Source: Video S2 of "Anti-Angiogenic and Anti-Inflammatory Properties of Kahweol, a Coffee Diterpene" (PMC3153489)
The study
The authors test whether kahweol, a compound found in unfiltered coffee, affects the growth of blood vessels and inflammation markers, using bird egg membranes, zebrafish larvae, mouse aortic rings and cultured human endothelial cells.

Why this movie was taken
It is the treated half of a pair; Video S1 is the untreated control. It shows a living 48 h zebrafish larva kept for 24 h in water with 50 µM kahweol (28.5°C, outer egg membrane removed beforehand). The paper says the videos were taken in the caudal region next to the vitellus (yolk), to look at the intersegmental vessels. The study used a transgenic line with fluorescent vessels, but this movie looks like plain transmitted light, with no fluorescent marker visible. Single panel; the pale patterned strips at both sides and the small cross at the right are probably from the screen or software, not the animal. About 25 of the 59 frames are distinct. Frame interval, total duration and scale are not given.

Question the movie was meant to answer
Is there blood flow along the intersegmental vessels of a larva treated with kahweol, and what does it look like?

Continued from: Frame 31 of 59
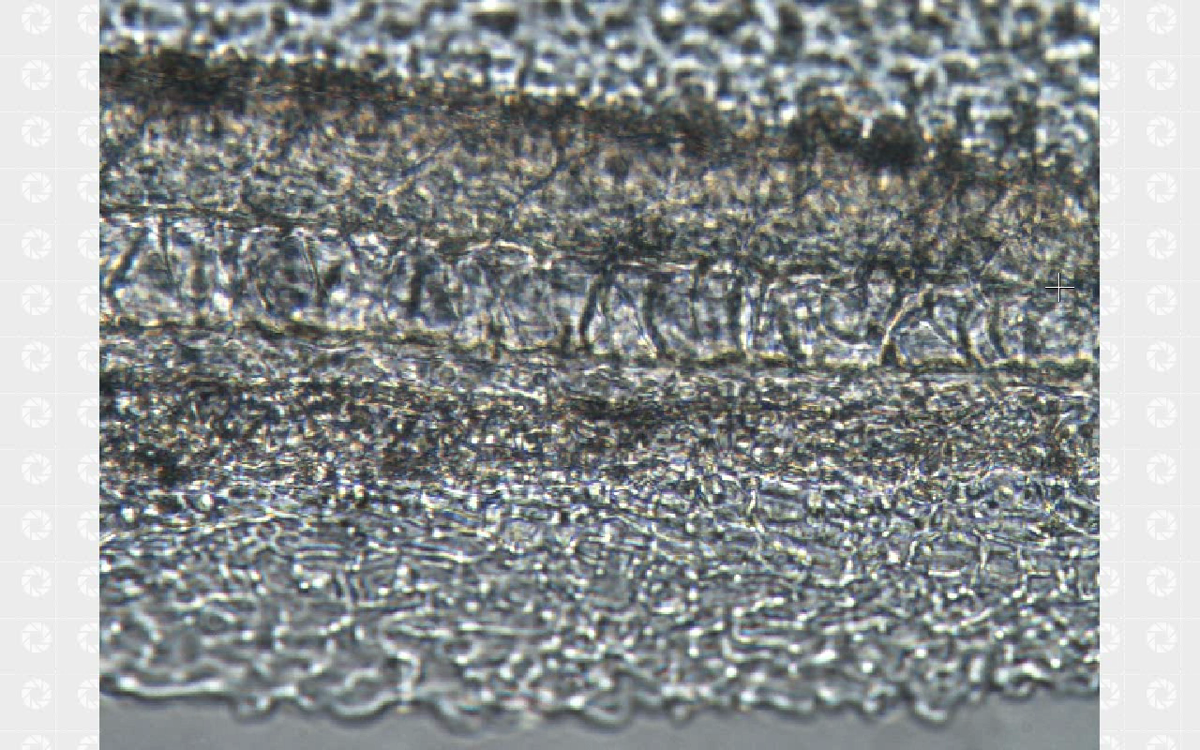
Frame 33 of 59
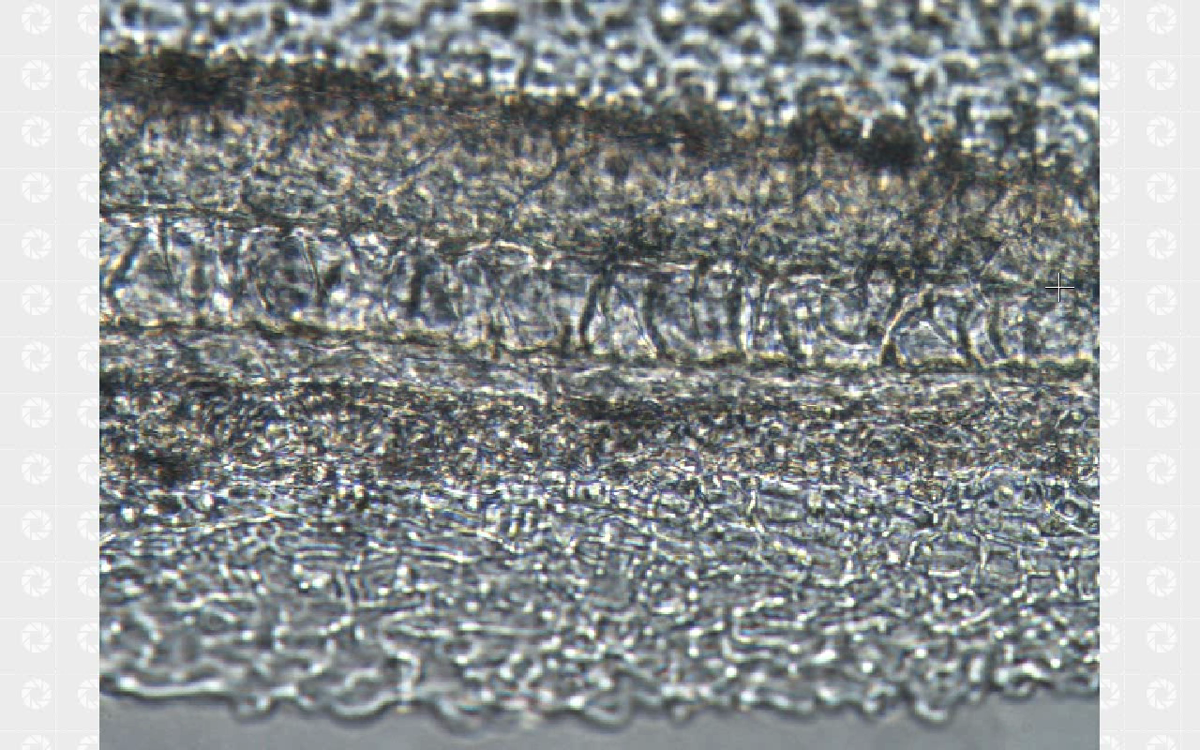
Blood cells in the presumed dorsal aorta have probably sped up again. The short, curved edges under the notochord give way to a paler, more drawn-out lengthwise texture, with only faint rounded outlines left toward one end. The still fin fold keeps its sharpness, so this is what I would expect if the heart is still delivering blood in pulses, although it is a single new pattern.

The deeper band, probably the vein, exchanges many of its coarse bright grains for finer, curved lines, so its contents are also being replaced, but its overall level of detail barely changes. Venous cells have now followed the aorta in some intervals and not in others, so any shared pulse is weak at best in these few images.

The notochord walls, fin fold and oblique somite lines stay fixed. No blood cell appears between the somites, which leaves the contrast between moving trunk blood and undetected intersegmental blood-cell flow unchanged.

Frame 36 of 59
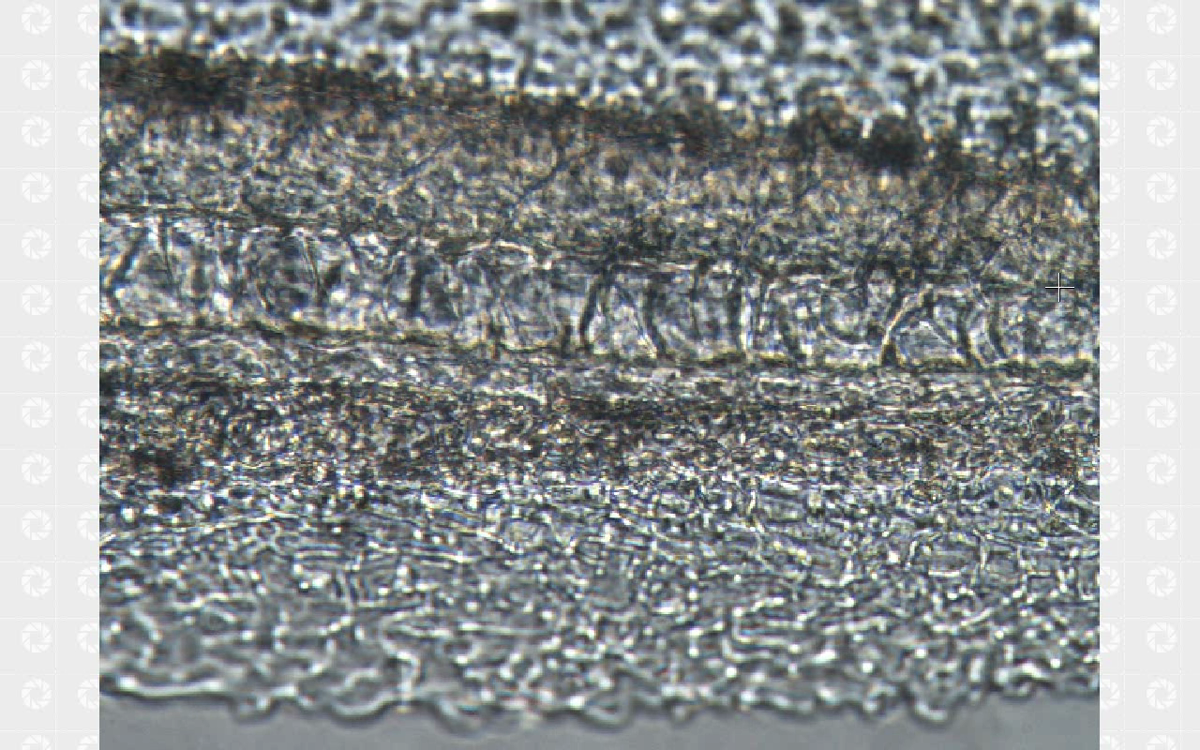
Blood cells keep being replaced in both axial vessels, and those in the presumed dorsal aorta have probably slowed from the last fast phase. In one step at the end of the interval, the drawn-out texture under the notochord gives way to short, curved edges and a few small rounded outlines near the fixed dark patch. Cells that move less during one exposure would look like this, and the fin fold is no sharper than before.

The deeper band, probably the vein, gains brighter grains and arcs in the same step, so its contents are also turning over. Just beyond its outer edge, a small striped cluster gives way to a rounder, fixed outline. The cluster lay on one of the narrow curved channels at the base of the ventral fin fold whose contents keep changing, so it was probably a group of blood cells passing through a caudal vein plexus branch.

The notochord walls and oblique somite lines stay fixed, and no cell enters an intersegmental path. Direction of axial flow still can't be read, because no cell can be matched between patterns.

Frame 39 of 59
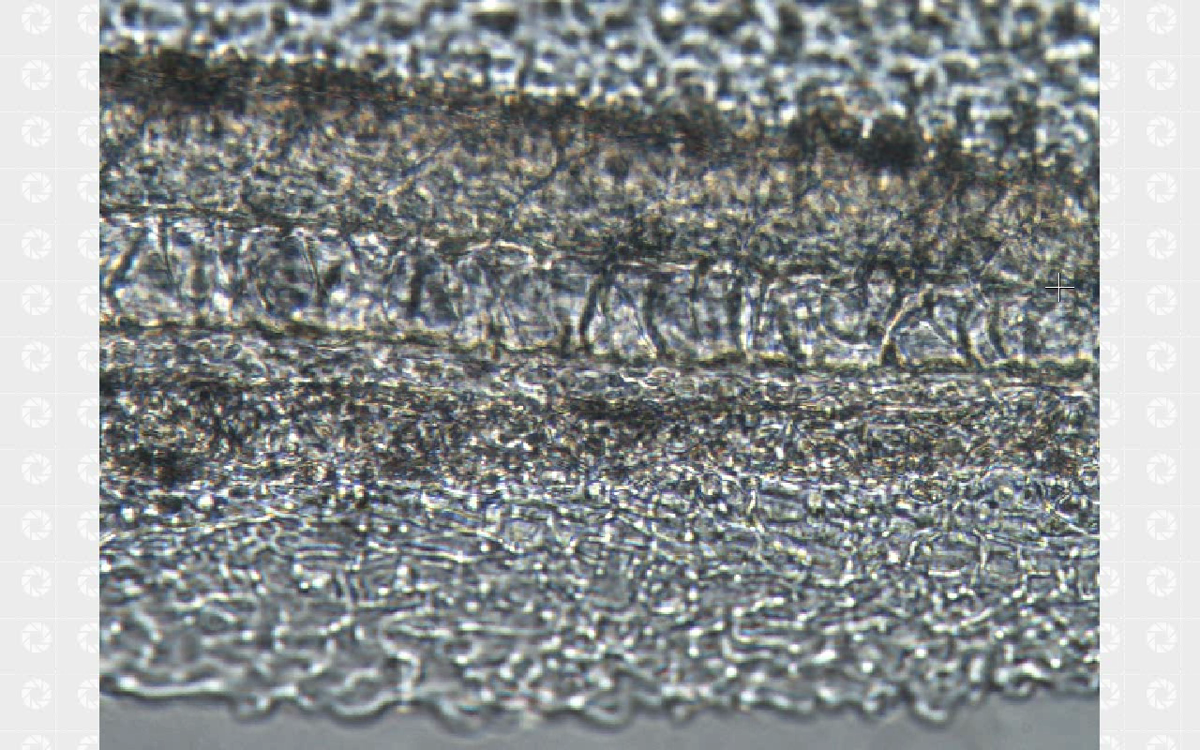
Blood cells in the presumed dorsal aorta are probably now in one of their slowest phases. The mixed, partly drawn-out texture under the notochord gives way in one step to a crowded row of small rounded outlines, some with bright rims, along much of the vessel. So many resolvable cells at once suggest that the aorta is well filled and that flow falls low between surges.

The deeper band, probably the vein, also exchanges its fine grain for more curved, ring-like edges, while the dark patch between the layers stays put, again as pigment would. Beyond the band's outer edge, small bright and dark bodies again change places along the narrow looping channels, while the skin texture around them is fixed. This supports perfused branches of the caudal vein plexus, and shows that single cells in small vessels can be detected in this recording.

The oblique somite lines stay fixed and cell-free. With cells this easy to resolve in the aorta and in narrow venous branches, passing intersegmental cells might be expected to show if in focus, but plasma-only flow remains possible.

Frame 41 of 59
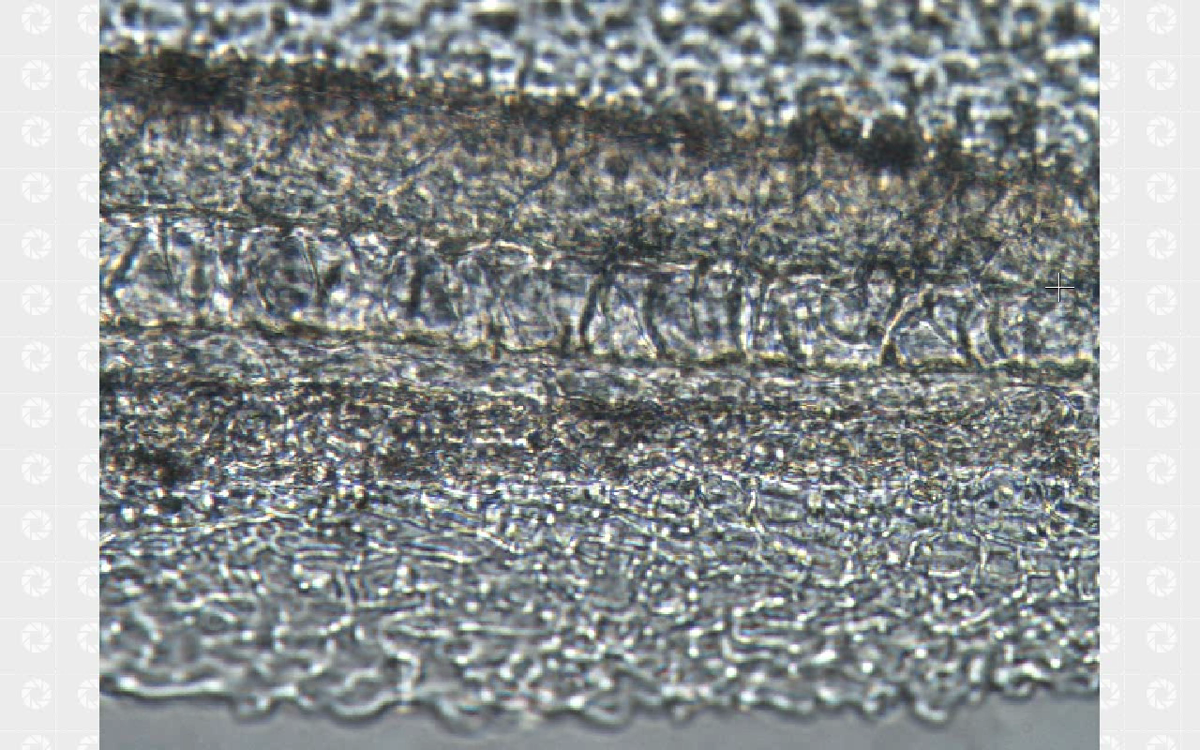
Blood cells in the presumed dorsal aorta have probably left their slow phase and been pushed forward again. In one step, the crowded row of small outlines under the notochord, including its bright-rimmed cells, gives way to a paler, smeared lengthwise texture. So full a row clearing at once fits a new surge from the heart better than slow drift, and the still fin fold has not softened.

The deeper band, probably the vein, stays more resolved: its fine grain is replaced by scattered rounded, dark-edged outlines about the size of the earlier aortic cells. This adds support for blood cells in the vein, and suggests that they are moving more slowly than the aortic cells at this moment, without establishing a regular phase difference.

The somite tissue and its oblique lines stay unchanged. Even this probable aortic surge brings no visible cell into an intersegmental path, while flow of plasma alone would remain invisible.

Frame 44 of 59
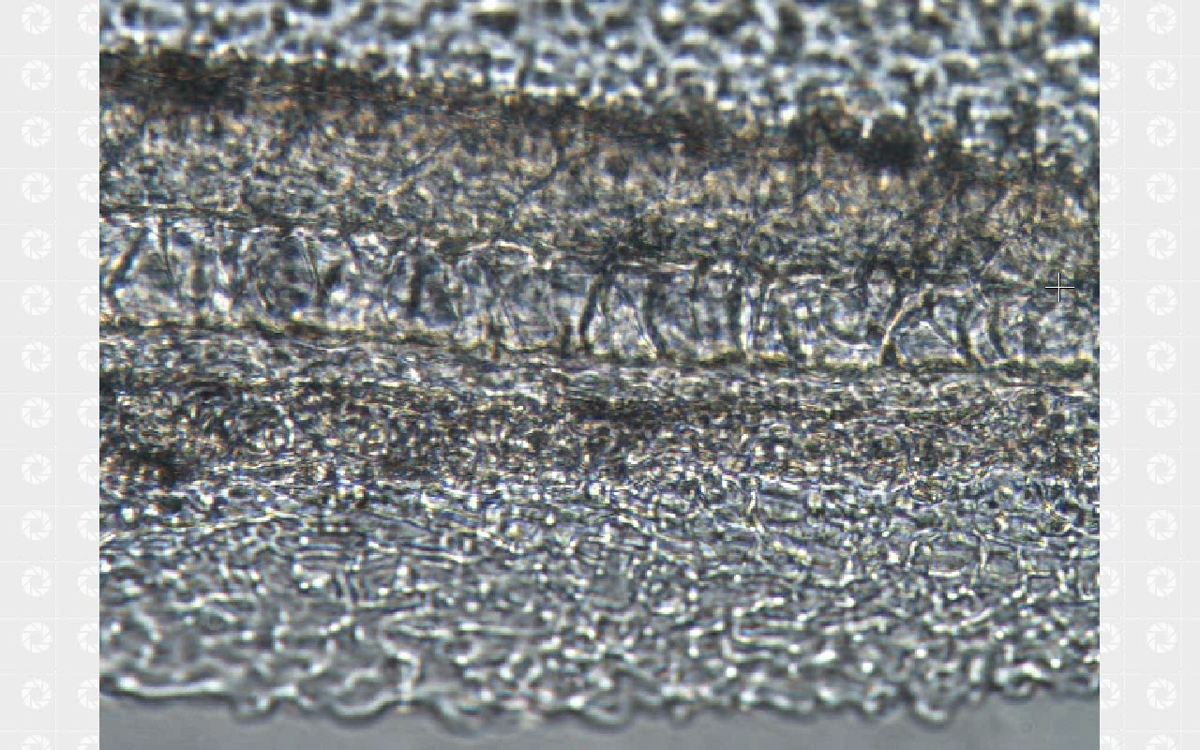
Blood cells in the presumed dorsal aorta have probably begun to slow after the last surge. The pale, smeared layer under the notochord has regained short dashes, dark spots and a few curved edges, but not the crowded row of outlines of the slowest phase. An intermediate texture like this fits cells losing speed between heartbeats, and the fin fold is no sharper than before.

The deeper band, probably the vein, is rearranged too: its scattered dark-edged outlines give way to coarser bright grains and nested arcs. Its cells are therefore still being replaced, but these shapes are too irregular to tell whether they move faster or slower than before, and none can be matched between images to give direction.

The notochord walls and the oblique somite lines keep their exact pattern. Trunk circulation continues, and no blood cell is seen taking an intersegmental path.

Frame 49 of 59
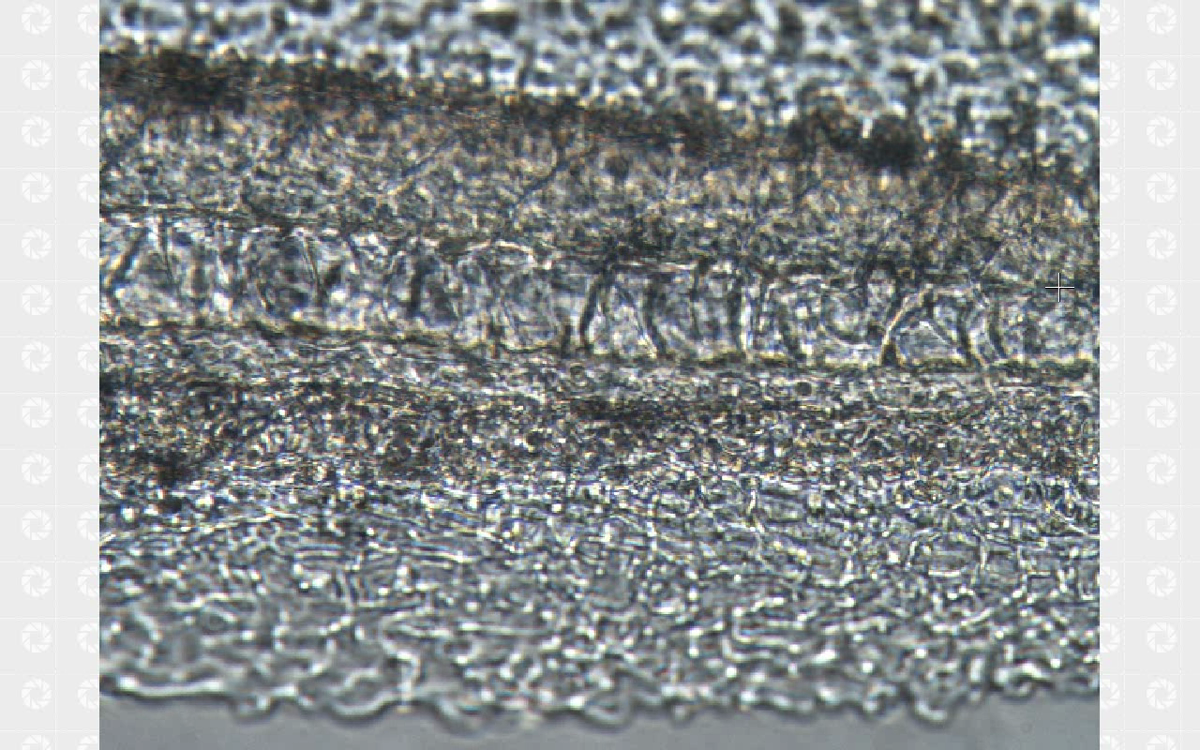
Blood cells in the presumed dorsal aorta have probably been pushed forward once more and then slowed. The short dashes under the notochord first blur into a pale, hazy layer, then a row of small rounded outlines appears, including a ring near the dark patch and another further along the vessel. The fin fold, which does not move, stays almost equally sharp through all three patterns, so the haze and the returning outlines belong to the blood, as expected if cells surge past and then slow.

The deeper band, probably the vein, exchanges its nested arcs for bright grains and then for small curved edges. It also loses fine detail while the aorta is hazy and regains it as the aortic outlines return, though by a smaller fraction. Both vessels may therefore share the heartbeat here, with the pulse weaker on the venous side.

The oblique somite lines stay fixed, and no cell enters an intersegmental path even in this slower phase.

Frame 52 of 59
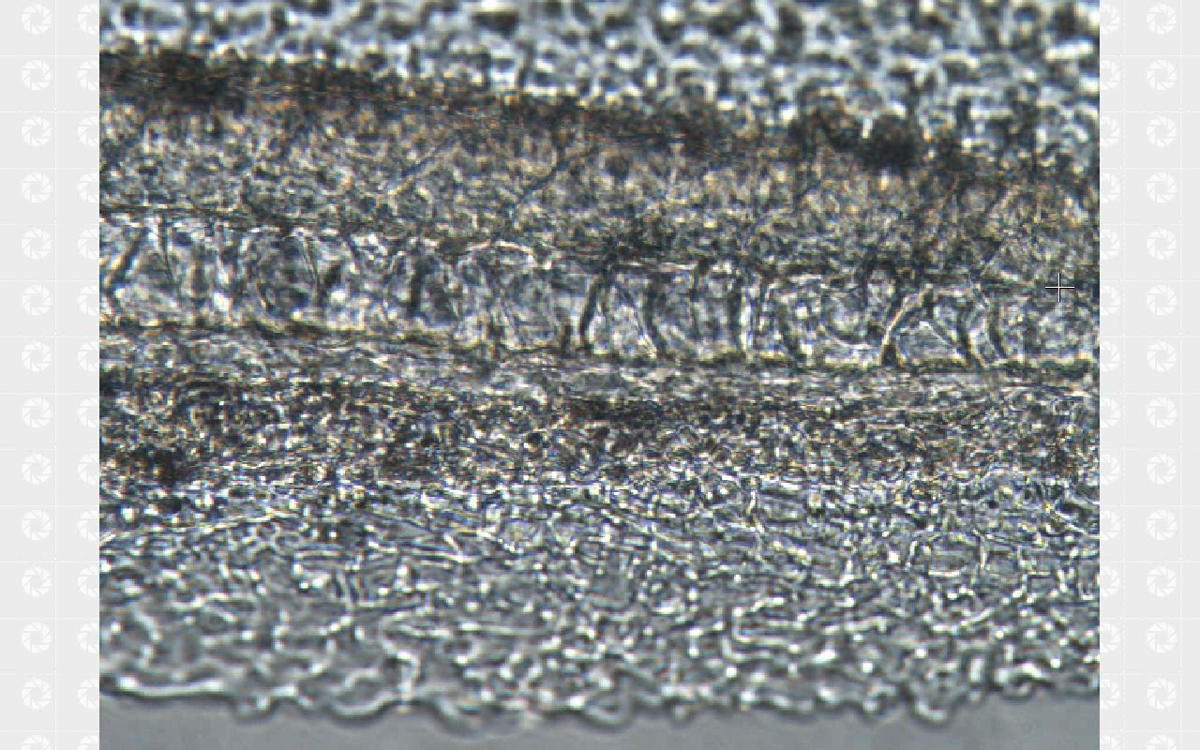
Blood cells in the presumed dorsal aorta have probably been driven into another fast phase. In one step, the small outlines under the notochord, including the ring near the dark patch and the one further along, give way to drawn-out, lengthwise streaks, the most elongated texture so far. The fin fold and notochord walls stay as sharp as before, so cells smearing along the vessel explain the loss of outlines better than softened image detail. That makes this one of the better single pieces of evidence for a heart-driven surge, although its timing and direction remain unreadable.

The deeper band, probably the vein, is rearranged at the same step but still shows small, dark-edged rounded shapes. Its cells are probably moving more slowly than the aortic ones at this moment.

Across the notochord, the oblique somite lines are unchanged. This clearer surge still brings no visible blood cell into an intersegmental path, though plasma-only or out-of-focus flow would escape notice.

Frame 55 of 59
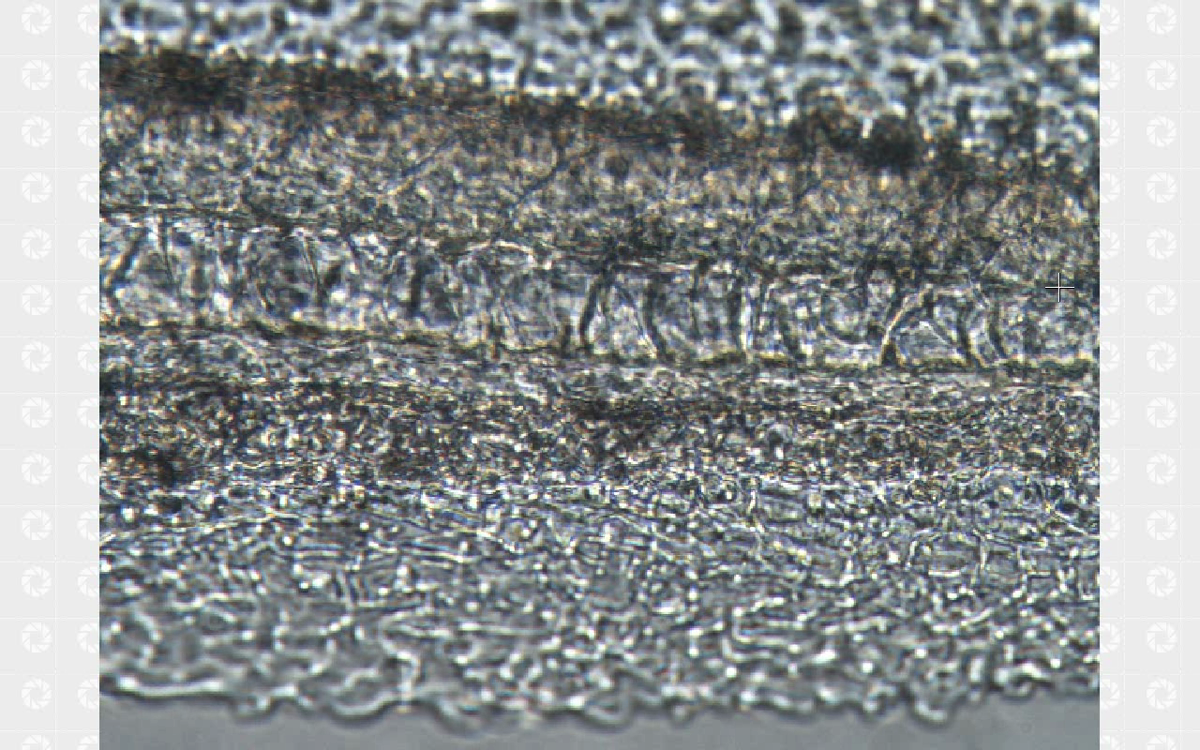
Blood cells in the presumed dorsal aorta are still being replaced, and some have probably begun to slow after the last surge. In one step, the even lengthwise streaks under the notochord become a mixed texture: drawn-out lines remain along part of the vessel, while short dark spots and a few curved edges return elsewhere. No full row of cell outlines has formed, so the flow is probably at an intermediate speed.

The deeper band, probably the vein, turns over at the same step. The dark nested arcs and small dark-edged shapes of the earlier pattern give way to finer, scattered bright grains, while the dark pigment patch at its outer edge stays put. The grains are too small and irregular to say whether venous cells have changed speed, and none can be matched to show direction.

The notochord walls and oblique somite lines hold still. Axial circulation therefore persists under kahweol, and again no blood cell is seen in an intersegmental path, although plasma-only or out-of-focus flow remains possible.

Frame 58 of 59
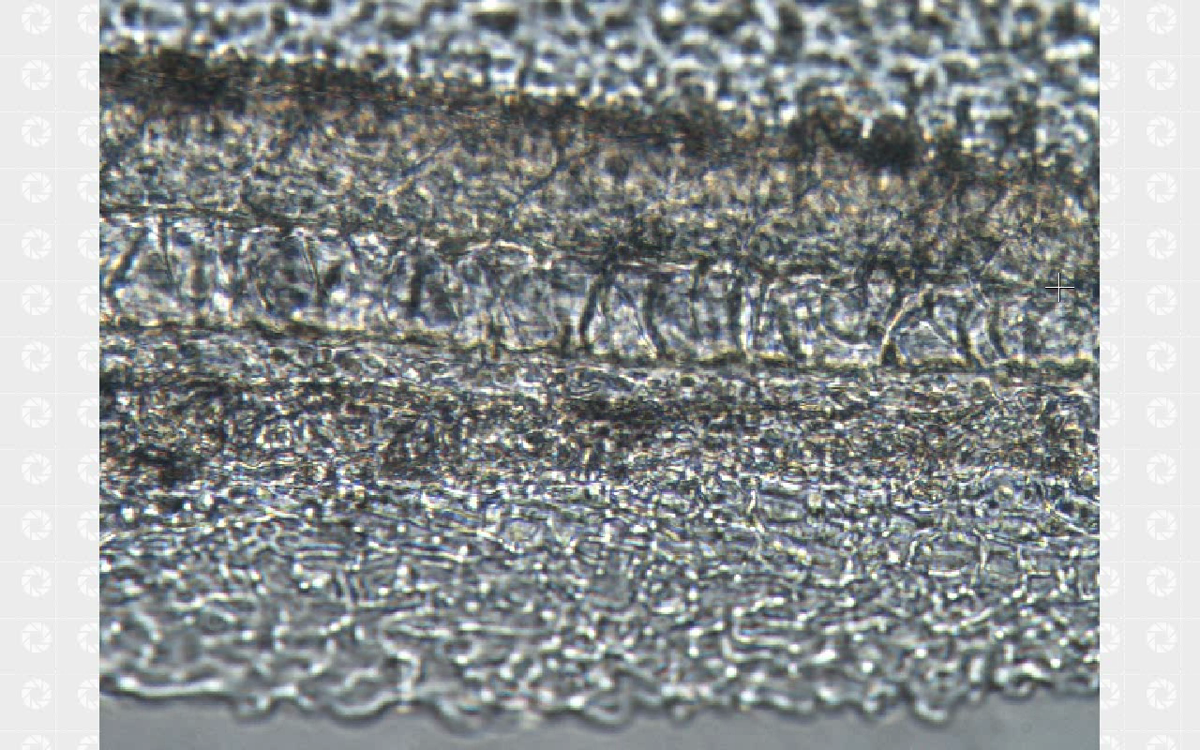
Blood cells in the presumed dorsal aorta have probably slowed further. In one step, the remaining lengthwise lines under the notochord break up into small dark-rimmed outlines and short nested arcs, some just above the fixed dark patch. The fin fold looks about equally sharp before and after, so cells smearing less during the exposure explain this better than image detail alone.

The deeper band, probably the vein, turns over too. My last note called its grains too irregular to read, but it held at least one rounded, cell-sized outline, which is now gone, replaced by finer arcs and grains. This fits a blood cell moving on, though I can't find where it went.

The somite tissue and its oblique lines remain fixed and cell-free. Near the movie's end, trunk circulation clearly looks more active than any intersegmental flow. Poorly opened or unconnected branches could explain that, but so could plasma-only or out-of-focus flow, and only the untreated control can link it to kahweol.

